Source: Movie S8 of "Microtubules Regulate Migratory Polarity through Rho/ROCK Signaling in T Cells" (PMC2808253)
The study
The authors disturb microtubules and ROCK signalling with drugs in CCRF-CEM cells, a human acute T lymphoblastic leukaemia line, and examine cell shape, polarity and migration. Migrating T cells normally have a lamellipodium at the front and a uropod at the rear.

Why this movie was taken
It allows the same cells to be compared before and after a second drug. Cells were treated with 20 µM nocodazole (depolymerises microtubules) for 10 min, placed on a dish coated with the integrin ligand ICAM-1, and stimulated with 1 nM of the chemokine CXCL12. Y-27632 (10 µM, inhibits ROCK1 and ROCK2) was added at 12 min. Single-panel greyscale time-lapse with no fluorescent marker described; on-screen labels read "Nocodazole" at the start and "+ Y-27632" at the end. One frame every 15 s, 150 frames; the printed clock runs from 0 to 37 min. No scale given.

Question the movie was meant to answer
How do the shape, surface protrusions and movement of nocodazole-treated T cells compare before and after Y-27632 is added?

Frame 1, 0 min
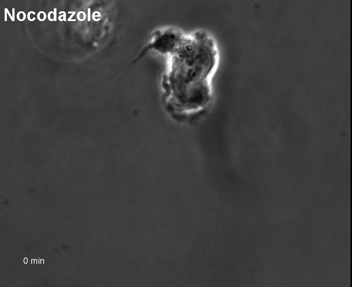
This T cell is attached through its integrin LFA-1 to ICAM-1, while CXCL12 acting on CXCR4 provides the signal to polarise and crawl. In migrating T cells generally, Rac-driven actin polymerisation pushes a flat lamellipodium forward, while RhoA and ROCK activate myosin II to contract the rear and release the uropod. Microtubules help keep these activities in balance; in other cells, depolymerising them frees the Rho activator GEF-H1 and raises RhoA–ROCK contractility. Nocodazole has already been acting for at least 10 min, so adding Y-27632 at 12 min asks whether ROCK is what maintains the cell's altered form.

The cell now looks contracted and irregular rather than well spread: its body is thick, with a bright phase halo, pinched at a waist and edged with small knobs that are probably blebs. It keeps some asymmetry, with a dark lobe drawn into a thin tapering process, perhaps a uropod or a retraction fibre still stuck to the substrate. The opposite end carries only a narrow, ragged fringe, with no broad lamellipodium. The faint band beyond it is too diffuse to call a protrusion, and a rounded neighbour lies out of focus, probably above the substrate. Direction of movement cannot be judged from one frame.

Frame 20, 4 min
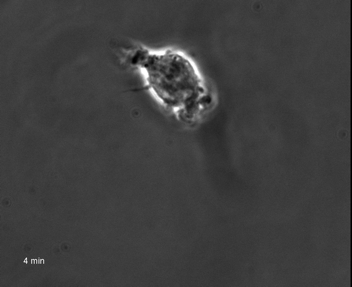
With its microtubules disrupted, the T cell keeps contracting and reshaping but hardly travels, ending only about a fifth of a cell length from where it began. The tapering process is gone within 15 s, so it was a short-lived extension or retraction fibre rather than a stable uropod. The cell then pinches into an hourglass, with a granular lobe and a smoother rounded one that probably holds the nucleus. Round bulges swell from its flanks, as expected of blebs, where cortical myosin tension drives cytoplasm outward beneath detached membrane. Two are large and clear at about 1.5 min. One disappears within 15 s. The other shrinks to a dark lump still present after 2 min, at a site that was already bulging before it, so the same patch of cortex seems to bleb repeatedly.

By 4 min the waist has relaxed into a single oval body. Dark knobs come and go at several sites, and a ragged projection now extends from one end, with knobs at the other and a thin fibre at the side. No single front has yet emerged, which fits excess RhoA–ROCK contractility, though ROCK has not yet been tested. The out-of-focus neighbour sweeps half the field in 15 s and is gone, confirming it was unattached and showing that fluid flows over the dish.

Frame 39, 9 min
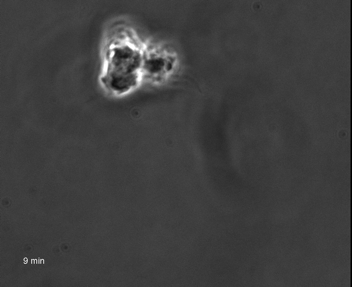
The microtubule-depleted T cell now travels by pushing its contents through a narrow neck. The ragged projection seen at 4 min swells into a dense lobe by 5 min, and this lobe grows as the body behind it shrinks, so cytoplasm is probably passing forward. The neck stays almost fixed on the dish meanwhile, perhaps a myosin-II-rich constriction that squeezes cytoplasm, and possibly the nucleus, through. The transfer is only partial: a knobbly rear lobe is still plainly joined to the cell at 9 min.

The cell shifts about half a cell length, nearly all of it between 4 and 7 min, then stalls without a flat lamellipodium. Blebby, contracted form therefore does not prevent a quick burst of movement, and the burst runs against the drift of loose cells, so flow did not carry it. The rear blurs from 7 min and sharpens at 9 min, when focus also changes between frames, so whether it lifted off the ICAM-1 is uncertain. It trails fine fibres that suggest residual adhesion.

A rounded cell with small blebs on one side appears at 5 min and is gone by 6 min. It was probably unattached, suggesting that blebbing does not require firm adhesion.

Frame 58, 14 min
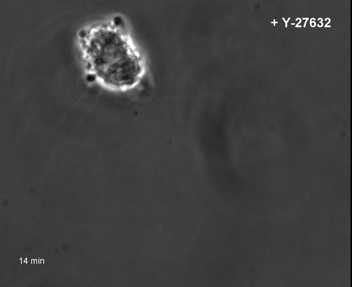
The T cell loses its waist and rounds into one compact oval, but this cannot yet be credited to ROCK inhibition. The neck was already widening at 10 min, before the drug, as the knobbly rear lobe swung along the flank and merged more broadly with the body; a similar waist relaxed without Y-27632 by 4 min. Dark knobs, probably blebs, crowd the rear lobe and dot the opposite edge at 10–11 min, so contractile activity is vigorous as the drug arrives at 11–12 min. A notch then remains on one flank and opens within about a minute. Y-27632 may hasten this by letting myosin II light chain lose phosphate and cortical tension fall.

Blebbing has not stopped: dark knobs still change places around the edge at 13–14 min. A beaded thin process appears at 13 min and is gone by 14 min, while faint straight fibres on one side suggest lingering adhesions. The faint veil at one end is too slight to call a lamellipodium. The cell shifts about a quarter of its length in this interval, mostly at 10–11 min, and then almost stops, so the drug has not sped it up. The next test is whether any waist returns.

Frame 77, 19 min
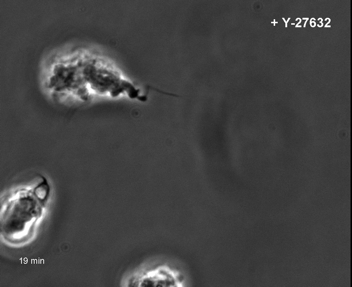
The T cell now trades its knobbly, contracted form for an elongated, front-to-rear shape, as expected if ROCK inhibition has lowered cortical tension enough for actin-driven protrusion to take over. The switch is delayed: the cell hardly moves for five minutes after the drug, and knobs still crowd one end at 15–16 min without a tight neck re-forming. It rounds up at 17 min with small projections all around its edge. By 18 min it flattens irregularly into folds that are probably ruffles. By 19 min a broad, paler margin, probably a lamellipodium, has advanced somewhat under half a cell length away from a tapering, beaded tail. The change is one of shape rather than area, because the footprint stays about the same.

That tail forms where a thin fibre has persisted since 15 min, its outer end roughly fixed as the body pulls away. It is probably an LFA-1–ICAM-1 anchor; in T cells, RhoA is implicated in uropod retraction [PMC2928276], so weakened ROCK may leave it stuck. A similar fall in blebbing followed by a tethered tail occurs in a companion recording with the same drug order, several minutes after Y-27632. Other cells filmed in nocodazole alone are still mostly irregular and knobbly at this age, though some elongate, so a spontaneous change is less likely but not excluded. A loose rounded cell brushes past at 16 min, and two others enter later.

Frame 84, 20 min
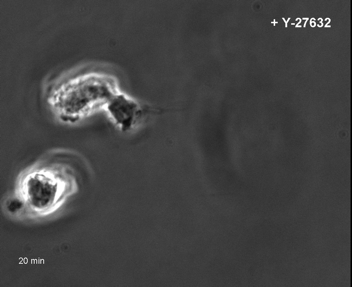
The T cell now reverses. Within about 30 s it draws in its broad margin and most of its tail and nearly rounds up, still tethered by the thin fibre. It then pushes cytoplasm back toward that tether, where small knobs merge into a dense, angular lobe joined to the bent body by a neck, and the whole cell shifts about a third of its diameter that way. A waist can therefore return about 8 min after Y-27632, perhaps through residual ROCK or MLCK-driven myosin II, or because the cell is stretched between two adhesions. Front-to-rear polarity formed without microtubules is evidently easily undone, although the new direction is roughly that in which loose cells drift, so flow may have favoured it.

A second cell encloses a clear, probably fluid-filled space beneath a dark, curling fold. This space moves inward and seems to break into smaller vacuoles, suggesting macropinocytosis after ruffling. The cell advances about a third of its length, then a thin veil spreads ahead, opposite a trailing knob. A third cell sweeps past, clearly unattached.

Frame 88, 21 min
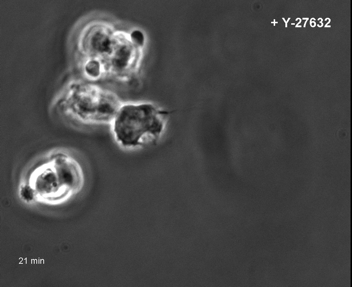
The T cell now builds a spreading front on the tether side, opposite the direction of its 19 min margin. The dense lobe first throws out a thin sheet with a dark, folded rim, then two arms with membrane between them. These sheets fold back as ruffles while the lobe roughly doubles in area and flattens, leaving a clear notch that may become a fluid-filled pocket. Folded sheets suggest Rac- and Arp2/3-driven actin growth, perhaps with too little adhesion to hold every edge down. The neck persists, so contraction or stretch still shapes the cell, but the lobe beyond it is actively protruding. Behind the neck, the thick, knob-tipped body shortens, probably as cytoplasm passes forward, and takes the position of the new rear.

The second cell loses its thin veil and rounds up around clear inner spaces, drawing its spiky trailing knob along as it shifts slightly, so that rear attachment is not fixed. A lobed cell or pair with two round bulges drifts in and slows beside the first cell, after the new front had begun, so contact did not trigger it.

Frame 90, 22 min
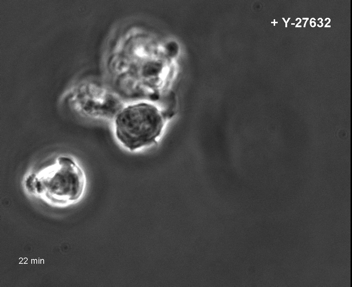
The T cell stops extending sheets and consolidates its new leading end into one compact lobe. Within about 15 s the two arms withdraw and the notch between them disappears, leaving a short curved spike where one arm ended. No clear vesicle is left behind, which gives no support to the fluid-filled pocket suggested at 21 min. By 22 min the lobe is rounded to polygonal with ring-like surface ridges, perhaps membrane folded over a remodelling actin cortex, or the nucleus now lying within it. The sheets were brief, but the lobe keeps the leading position and the neck keeps the knobbly body behind it, so polarity is steadier than the protrusions that express it. The body behind the neck continues to shorten slightly, its far end drawing forward.

The lobed cell or pair keeps moving until it abuts or overlies the first cell, so its slowing at 21 min was not a stop. A thin veil appears near the tether, but overlap hides which cell made it. The second cell draws its knob closer on a short neck while staying nearly in place.

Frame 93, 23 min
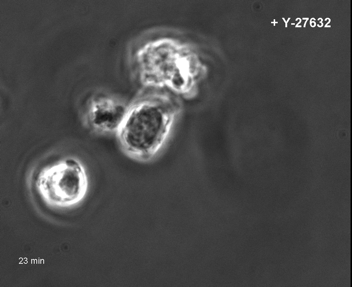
The T cell now extends membrane toward the former tether while gathering in its rear. The veil stays with this cell as the lobed neighbour shifts off it, which largely settles the ownership left open at 22 min. It first draws out to a point with a straight, taut edge, probably held by an adhesion, then broadens within about 15 s into a rounded, folded cap, probably an actin-driven ruffle. The neighbour's halo blurs it, so whether it lies on the ICAM-1 or rises off cannot be told.

A small angular projection beside the lobe lasts only briefly, as the lobe lengthens into an oval with a paler rim around its dark core. The granular rear body shortens by about a quarter behind its neck and now resembles a uropod, the contracted rear of a polarised T cell. ROCK inhibition has therefore not abolished rear retraction; residual myosin II or membrane recoil could drive it.

The second cell absorbs its trailing knob and becomes nearly round without travelling. The neighbour remains lobed and mobile, so it is still poorly anchored.

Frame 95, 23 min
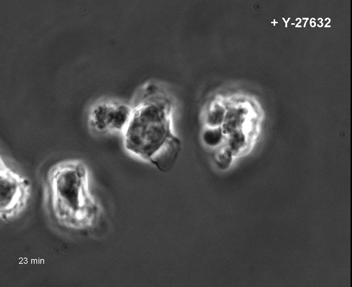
The T cell now protrudes from two parts of its lobe at once, both away from the necked, knobbly rear, so ROCK inhibition has released membrane extension without focusing it into a single front. As the cap near the former tether persists on one flank, a short spike and a fine line appear on the other side of the leading end with a faint veil between them. Within about 15 s this veil becomes a thin, almost organelle-free sheet about half the lobe's length, edged by dark folds. Its speed and thinness suggest Arp2/3-driven actin growth rather than a round, pressure-driven bleb, though phase contrast cannot settle it. The rear stays joined at the neck and seems divided into two dark lumps.

The second cell, nearly round at first, lengthens within about 15 s into a dense body with a granular, faintly veiled end, regaining asymmetry. The neighbour leaves freely, turning and carrying several round bulges, probably blebs. A knob-edged cell also enters.

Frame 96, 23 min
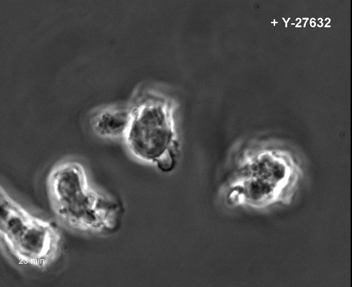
The T cell withdraws its newer sheet almost as fast as it made it, while the cap near the former tether persists, so its protrusions turn over at different rates around one leading lobe. Within the same clock minute the broad sheet narrows to a short, clear, dark-rimmed loop beside a small knob, while the lobe rounds into an oval. The loop is probably the sheet folding back as its actin disassembles, but its smooth, rounded outline means a bleb cannot be excluded. The rear stays joined, its two lumps now one granular cluster beside paler cytoplasm, so they were probably shifting organelles.

The second cell extends its veiled end into a folded, dark-edged protrusion, bending into an elbow while its opposite end stays nearly fixed. This is extension more than travel. The neighbour drifts farther, its round bulges replaced by one small clear loop, though rotation may hide others. The entering cell proves elongated and slides in quickly, probably carried by flow.

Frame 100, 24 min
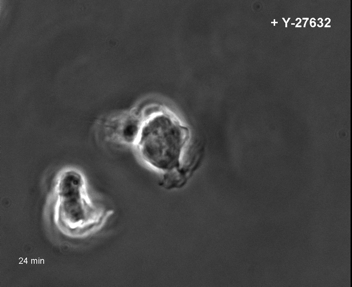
The T cell again protrudes at its leading end, now with a net shift: the lobe moves about a quarter of its width that way while the cap near the former tether shrinks to a small fold. The clear loop first collapses into dark spikes over about 30 s. From the same side the cell then raises a clear blister and a fan-like sheet, which widen into folded ruffles. This regrowth of folded membrane makes an actin-based sheet more likely than a bleb for the loop, though the blister could still be pressure-driven.

The rear keeps trailing behind its neck but changes shape. It rounds up, extends a fine spike away from the direction of travel, then thins to a pale veil in the last 15 s as its dark contents gather near the neck. The veil could be spreading membrane, or a rear stretched thin between the moving lobe and an adhesion at the spike; it is too recent to call a protrusion.

The second cell straightens and thins its folded protrusion into a curved, pointed edge, with little travel. The neighbour and the elongated cell sweep away in parallel, strengthening the case for flow.

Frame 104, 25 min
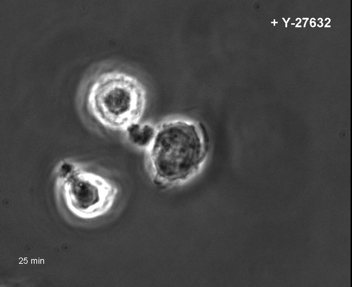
The T cell now moves as a polarised unit: its lobe advances by roughly a third of its width while the rear retracts behind it. The pale rear veil shrinks within 15 s, briefly leaves a thin, probably adhesive fibre, then condenses into two dark knobs on the neck. The lobe grows broader and rounder, so some cytoplasm has probably moved forward. Retraction with ROCK inhibited could reflect residual myosin II, or simply membrane recoil as adhesions release.

On the leading flank, the fan-like ruffles fold into dark spikes, then a single ridge lying against the lobe. The body thus advances without a lasting lamellipodium.

The second cell makes a similar shift: its body rounds toward the folded protrusion while the opposite end, nearly fixed, thins into a small dark knob. A rounded cell, probably unattached, drifts in and reaches the first cell's rear only after retraction had begun, so contact did not trigger it.

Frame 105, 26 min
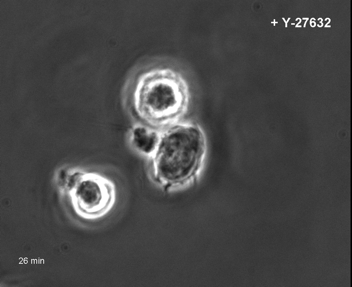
The T cell keeps advancing while its leading edge quietens: the lobe shifts about a tenth of its width in 15 s, at least as far as in the intervals just before, even as it narrows from nearly round to oval and the ridge on its leading flank flattens into the cell edge. Body movement therefore continues briefly without a visible sheet, perhaps as the retracting rear or cytoplasmic flow carries it, though drift could add to it. Protrusive activity persists only as short dark spikes along one side, near the earlier small fold. The two rear knobs remain a compact cluster, now pressed closer to the lobe across the neck, so retraction continues under ROCK inhibition. Faint fibres reach outward behind them, probably retraction fibres still held to ICAM-1.

The second cell withdraws its pointed edge and rounds up. Its single dark rear knob becomes two paler lumps, perhaps cytoplasm redistributing or the tail stretching as the body shifts slightly away.

The rounded cell slides most of its diameter, from beside the rear knobs to the lobe's flank, without visible protrusions. This supports drift rather than crawling, and any contact has not visibly triggered protrusion toward it.

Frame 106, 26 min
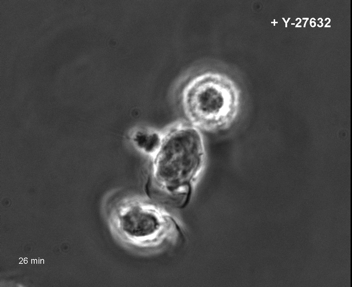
The T cell raises a new sheet just as its lobe pauses. From the side that carried short spikes, it spreads a thin, nearly organelle-free sheet about as wide as the lobe and a third of its length, bounded by dark, curled folds. This again suggests Rac- and Arp2/3-driven ruffling, with edges that probably fold because they adhere poorly. A bright gap between the sheet and lobe could be a forming macropinocytic pocket, but no closed vesicle is visible. The lobe barely advances and the compact rear cluster stays joined with its outward fibre, so membrane extends before the body follows, if it follows at all.

The second cell has probably come loose: within the same clock minute, an oval cell with a folded veil lies about a body diameter away, without the rear knobs. That is too fast for crawling, although replacement by another cell is possible. The rounded cell slides on by nearly its diameter, consistent with flow.

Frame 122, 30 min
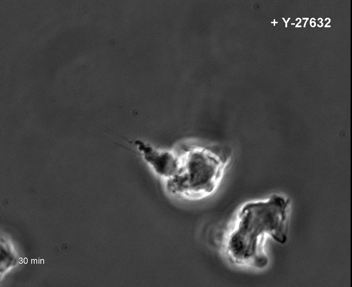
The T cell's body follows its new sheet: the sheet folds down within a minute while the lobe advances roughly a third of its width into that side. The cell then turns, and its rear is drawn into a long tail. A dark spike beside the neck at 28 min shrinks to a knob, and by 29 min the compact rear cluster stretches into a beaded taper. The outer ends of its fibres stay roughly fixed while the lobe shifts about another third of its width away and a thin veil forms on the opposite flank. These fibres are probably LFA-1–ICAM-1 anchors that weakened ROCK–myosin contraction releases only slowly; other cells given both drugs also trail long tails before detaching. The lobe's bright halo at 30 min suggests it has partly rounded off the dish, so flow may be helping to pull it.

The second cell slides past quickly, then slows as its halo fades, probably reattaching. Folded ruffles at its forward end precede further travel of about a cell length by 30 min, when it bends into a flatter body with two arms. Sustained protrusion on the leading side suggests crawling, although flow in the same direction cannot be excluded.

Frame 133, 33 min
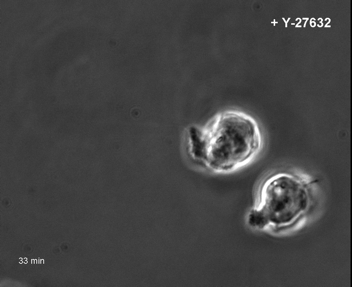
The T cell now brings its rear along: the long tail shortens into a compact dark knob within about a minute, then trails the lobe, at times as a flat plate, as the cell shifts most of its lobe width. Slow release has given way to retraction, driven perhaps by residual myosin II, membrane recoil or actin-driven pull from the front. A fibre still reaches back at 32 min and is barely visible by 33 min, when focus on it is poor, so the last adhesion may be weakening but has not clearly failed. The lobe starts rounded, throws out ruffles and a curled fold around a clear pocket on its leading flank, then rounds again.

The second cell moves in clearer steps. Its forward arms give way to a broad edge by 31 min, then its rear gathers into one knob and follows as the body shortens and rounds, leaving a pale forward veil. Both cells move obliquely to a loose clump passing at 30–31 min, which favours crawling over drift, though flow may still contribute.

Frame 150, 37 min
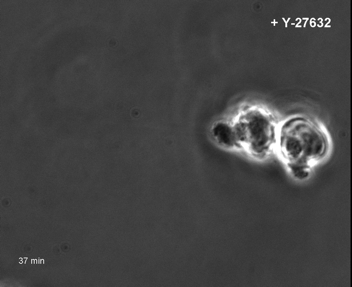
The second T cell now crawls by repeated protrusion and rear retraction, covering most of a cell diameter in four minutes. It curls out a sheet on a new side, lengthens toward it, then builds a broad folded front at 35 min. By 36 min cytoplasm fills this front, and by 37 min the cell rounds with its dark rear knob following. Its path crosses that of the first cell, and the two end up abutting, so uniform flow cannot explain it. Actin protrusion and residual rear retraction can therefore be coupled without intact microtubules and with ROCK inhibited.

The first cell advances until about 34 min, still tethered by a fibre, then stalls as its rear swells into a granular lobe, drawing it in again only by 37 min. That rear has stayed on the same side of the lobe since 21 min, as a uropod would.

Compared with the knobbly state before Y-27632, the leading end now makes folded sheets in place of round knobs, and knobs are confined to the rear. Movement is more sustained, but not clearly faster at its best: the burst at 4–7 min, before the drug, matched the quickest later ones. ROCK probably favoured blebbing over sheet-like protrusion, but waists persist and spontaneous change is not excluded.

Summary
T cells crawl by coupling actin-driven protrusion at the front to adhesion through LFA-1 and myosin II contraction at the rear. In other cells, losing microtubules raises RhoA–ROCK contractility through GEF-H1. Here, the nocodazole-treated cell was thick, pinched and knobbly at 0 min. Until the drug it reshaped repeatedly, with probable blebs, some recurring at one site. It was not stationary: it squeezed through a neck at 4–7 min, moving half a cell length, and had shifted nearly one cell diameter by 11 min.

After Y-27632 at 11–12 min, the cell almost stopped and knobs persisted for about five minutes. Ruffle-like folds and a broad margin appeared at 18–19 min, with a tapering tail and a thin, probably adhesive fibre. From 20 min the cell reversed toward that fibre. Its new leading lobe then made sheets, folds and ruffles that mostly collapsed within a minute or so (21–27 min), while the necked, knobbly rear stayed on the same side to the end. Between 28 and 33 min that rear stretched into a long tail, then followed. A second cell alternated protrusion and rear retraction at 30–37 min. Both ended compact, with dark rear knobs.

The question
The movie answers this partly. Before Y-27632, the one cell followed is contracted, with knobs and probable blebs all round (0 and 11 min). Afterwards, protrusions become broader and sheet-like (19 and 23 min), round knobs retreat to the rear, and tails lengthen. Movement differs less in speed than in kind. The net rate was about one cell diameter in 11 min before the drug and about two in 17 min from 20 min onward, and the fastest bursts were alike. Later travel was more sustained, with one reversal (compare 19, 26 and 37 min). This fits ROCK activity favouring blebs and restraining sheets. Rescue is incomplete: sheets are short-lived, and necks remain at 26 and 37 min. Only one cell spans both conditions. Its travel before the drug ran against the drift of loose cells and its later travel broadly with it, so flow may inflate the later distance. This movie has no nocodazole-only control. In companion recordings without Y-27632 most cells stay irregular and knobbly to about 24 min, though some elongate, so spontaneous change is less likely but not excluded.

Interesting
First, the cell reversed after 19 min, making its former tail side the new front, then kept that axis for about 16 min. Without microtubules, polarity may be easily reset yet still be held. The reversal is clear; its cause is not, and flow may have favoured the new direction. Imaging Rac activity and the centrosome, without flow and with a microtubule washout, would test this.

Second, clear pockets formed beneath curled folds (second cell at 19 min, first cell at 26 and 31–33 min). They could be macropinocytosis. I am moderately confident for the second cell, where the space moved inward and broke up, and doubtful for the first, where no closed vesicle was seen. Fluorescent dextran uptake, with and without a PI3K or Rac inhibitor, would test it.

Third, a uropod-like rear with a neck persisted and retracted under Y-27632 (21–37 min), although Rho–ROCK signalling is implicated in forming the T cell uropod and RhoA in retracting it [PMC2928276]. Incomplete ROCK inhibition, MLCK-driven myosin II or passive recoil could explain this. The persistence is clear, the mechanism a guess. Knobs at the rear also occur in nocodazole alone, so the structure itself need not be a drug effect. Staining phosphorylated myosin light chain, raising the Y-27632 dose, and adding blebbistatin (a non-phototoxic form for live imaging) or an MLCK inhibitor would separate these.

